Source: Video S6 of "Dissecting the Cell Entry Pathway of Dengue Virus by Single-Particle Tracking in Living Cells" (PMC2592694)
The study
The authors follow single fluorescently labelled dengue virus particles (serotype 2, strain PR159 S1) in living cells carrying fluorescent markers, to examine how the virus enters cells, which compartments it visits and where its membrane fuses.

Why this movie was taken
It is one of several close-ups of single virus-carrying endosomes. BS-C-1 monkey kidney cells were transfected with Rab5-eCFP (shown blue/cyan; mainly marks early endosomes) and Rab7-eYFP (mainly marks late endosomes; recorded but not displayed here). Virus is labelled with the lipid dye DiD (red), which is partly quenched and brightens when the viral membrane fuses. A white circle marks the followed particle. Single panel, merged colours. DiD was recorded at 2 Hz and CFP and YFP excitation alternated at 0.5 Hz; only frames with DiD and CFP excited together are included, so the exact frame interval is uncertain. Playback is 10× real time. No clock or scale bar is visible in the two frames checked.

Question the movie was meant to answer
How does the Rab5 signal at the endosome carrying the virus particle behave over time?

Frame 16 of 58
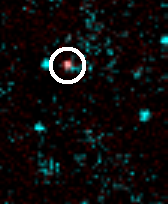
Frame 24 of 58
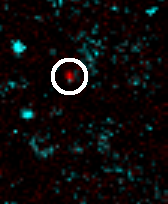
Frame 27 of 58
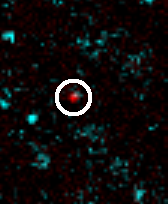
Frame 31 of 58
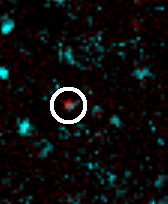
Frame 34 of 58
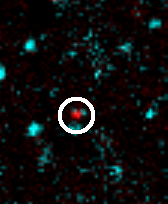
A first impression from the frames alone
The carrier first makes a long move in the same few frames in which it loses its last substantial Rab5. The carrier stays nearly in place from frame 1 to 23 while Rab5 falls in steps. Between frames 23 and 25 Rab5 reaches background and the carrier travels nearly one marker-circle diameter, then stays mobile. Bright early endosomes nearby do not share the move, so stage drift does not explain it. Rab5 or its effectors may have held the endosome in place, for example through tethers or a motor balance that changes when Rab5 leaves. In other cells Rab7 effectors recruit motors, so gain of Rab7 could equally be the trigger. This is one endosome, so the coincidence could be chance.

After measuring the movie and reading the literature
Virus endosome starts moving after losing Rab5
A nearly still dengue-carrying compartment began making long jumps four frames after losing most of its early-endosome marker, and one similar event appears in another movie, but other compartments start moving without losing the marker or lose it without starting to move.

What decides this question cannot be done here: many tracks aligned to Rab5 loss with Rab7 shown, and a test of motors. So the cause is untested.

The behaviour itself is real in the one carrier followed in Video S6. It jitters for 23 frames (median step 2.5 px, none above 6.8), travels about 31 px over frames 23-25 and stays mobile (14 of 35 steps above 9 px, against none of 22 before). Neighbouring Rab5 spots do not share the shift.

The timing is looser than first described. Most Rab5 is gone by frame 20, while motion changes at frame 24, with an uncertainty range of 20-42. Rab5 then hovers near upper background levels rather than vanishing, with a compact spot beside the virus in frame 25. Bright Rab5 neighbours also jump, one by about 21 px at frames 22-23.

Other movies give a mixed answer. A scan for still-to-mobile switches found seven, using a rule loosened after it missed a visible case. Rab5 is displayed in six: three coincide with falling Rab5, two precede or accompany rising Rab5, and one has no Rab5. The closest repeat is in S2 near raw frame 153, where Rab5 halves just before a lasting run; Rab7 rises over the same period, so the two causes are not separated. Counting the other way, two of six displayed Rab5 losses lead into sustained motion. S2's final loss is followed by a long slow period, and S3 and S7 carriers were already mobile. In S5 a carrier still for 22 frames leaps up to 48 px although its legend says Rab5 is present throughout; this rests on the legend, since Rab5 is not displayed.

Measurements favouring a Rab5 brake are the S2 event and fewer big steps at high Rab5 in S3 (4% against 32%) and S2 (8% against 12%); rank correlations in S2, S3 and S7 are near zero.

The best reading is ordinary stop-and-go transport, perhaps loosely tied to maturation. Rab5 endosomes are known to alternate between little movement and long runs, and the source paper describes static and dynamic early endosomes carrying dengue. Blocking tubule fission, another maturation step, stops endosome motion elsewhere. The source uses this movie only for gradual Rab5 release; Figures 3 and 4 show no motion analysis. What remains new is the order of events in one carrier, with one similar event in S2.

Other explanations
1. Loss of Rab5 or its effectors releases a tether or changes the motor balance (about 15%). FOR: 2 of 6 displayed losses lead into sustained motion (S6, S2 at 153). AGAINST: 4 of 6 do not; four-frame lag in S6; in S2's final loss (source text: late endosome by 342 s, raw frame about 684) the carrier stayed slow until about raw frame 762 apart from three 6 px steps; S5 and S4 big steps while Rab5-positive by legend.
2. Change in Rab7 recruits motors (about 7%). FOR: Rab7 effectors recruit motors (PMC9845747); in S2 Rab7 rises from 22 to 55-71 across the event at 153, so the repeat does not separate Rab5 loss from Rab7 gain. AGAINST for S6: its legend says Rab7 colocalises throughout, so first arrival is not the trigger; amount is not shown.
3. Fission or contact with a neighbour frees the carrier (about 5%). FOR: a Rab5 spot leaves the carrier's lower left in frames 14-17; blocking tubule fission stops endosome motility in PMC3091875. AGAINST: possibly a passing neighbour; Rab5 recovers to 110 by frame 19; eight frames too early.
4. Artefact (about 3%). AGAINST: neighbours and DiD stay bright, no shared shift, jointly excited frames only. Motion could lower apparent Rab5 in frame 24 alone.

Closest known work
Nearest: PMC2592694 (source, opened): gradual Rab5 loss in this same movie, static and dynamic early endosomes. Left as new: only the timing of motion onset relative to Rab5 loss in one carrier, plus one similar event in S2.
PMC3167862 (opened, passages): Rab5 endosomes alternate little movement with long dynein-driven runs; same stop-and-go motion, no virus and no Rab conversion.
PMC3091875 (opened, passages): tubule fission triggers endosome motility and acidification; same idea that a maturation step starts motion, but uses dynasore and EGF and has no single-endosome Rab5-loss timing in the passages read.
PMC9845747 (opened, passages): review of motor recruitment changing with maturation and of Rab7 effectors.
PMC10397212 (opened, passages): directed runs, quiet periods and collision-triggered conversion at an earlier stage (APPL1 to EEA1).
PMC4065388 (opened, passages): single retroviruses with Rab5 and Rab7; pools differing in maturation rate and mobility; no aligned onset in passages read.
Not found in the open collection: source reference 34 (static and dynamic endosomes) and Rink 2005, either of which could already contain this.

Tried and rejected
Decisive tests that could not be run: many tracks aligned to Rab5 loss, the S6 Rab7 channel (not displayed), and microtubule, dynein or active-Rab5 perturbation. Tests that came out against a Rab5 brake: simultaneity (frame 20 against 24); dose relation within phases; rank correlation across movies (S2 -0.11, p=0.11; S3 -0.06, p=0.41; S7 +0.06, p=0.71); before/after medians at loss in S3 (4.9 and 4.3 px). Tests that came out for it: S2 event at 153 and the S2/S3 big-step fractions. My first report said none of the other movies repeat it; the switch scan showed that was wrong. The scan at its stricter setting missed the visible S5 switch, so it was loosened after seeing this and its counts are post hoc. Stage drift rejected. S2/S3 were sampled every 4 raw frames and Rab5 display scales may differ. No speed quoted: this movie has no scale.

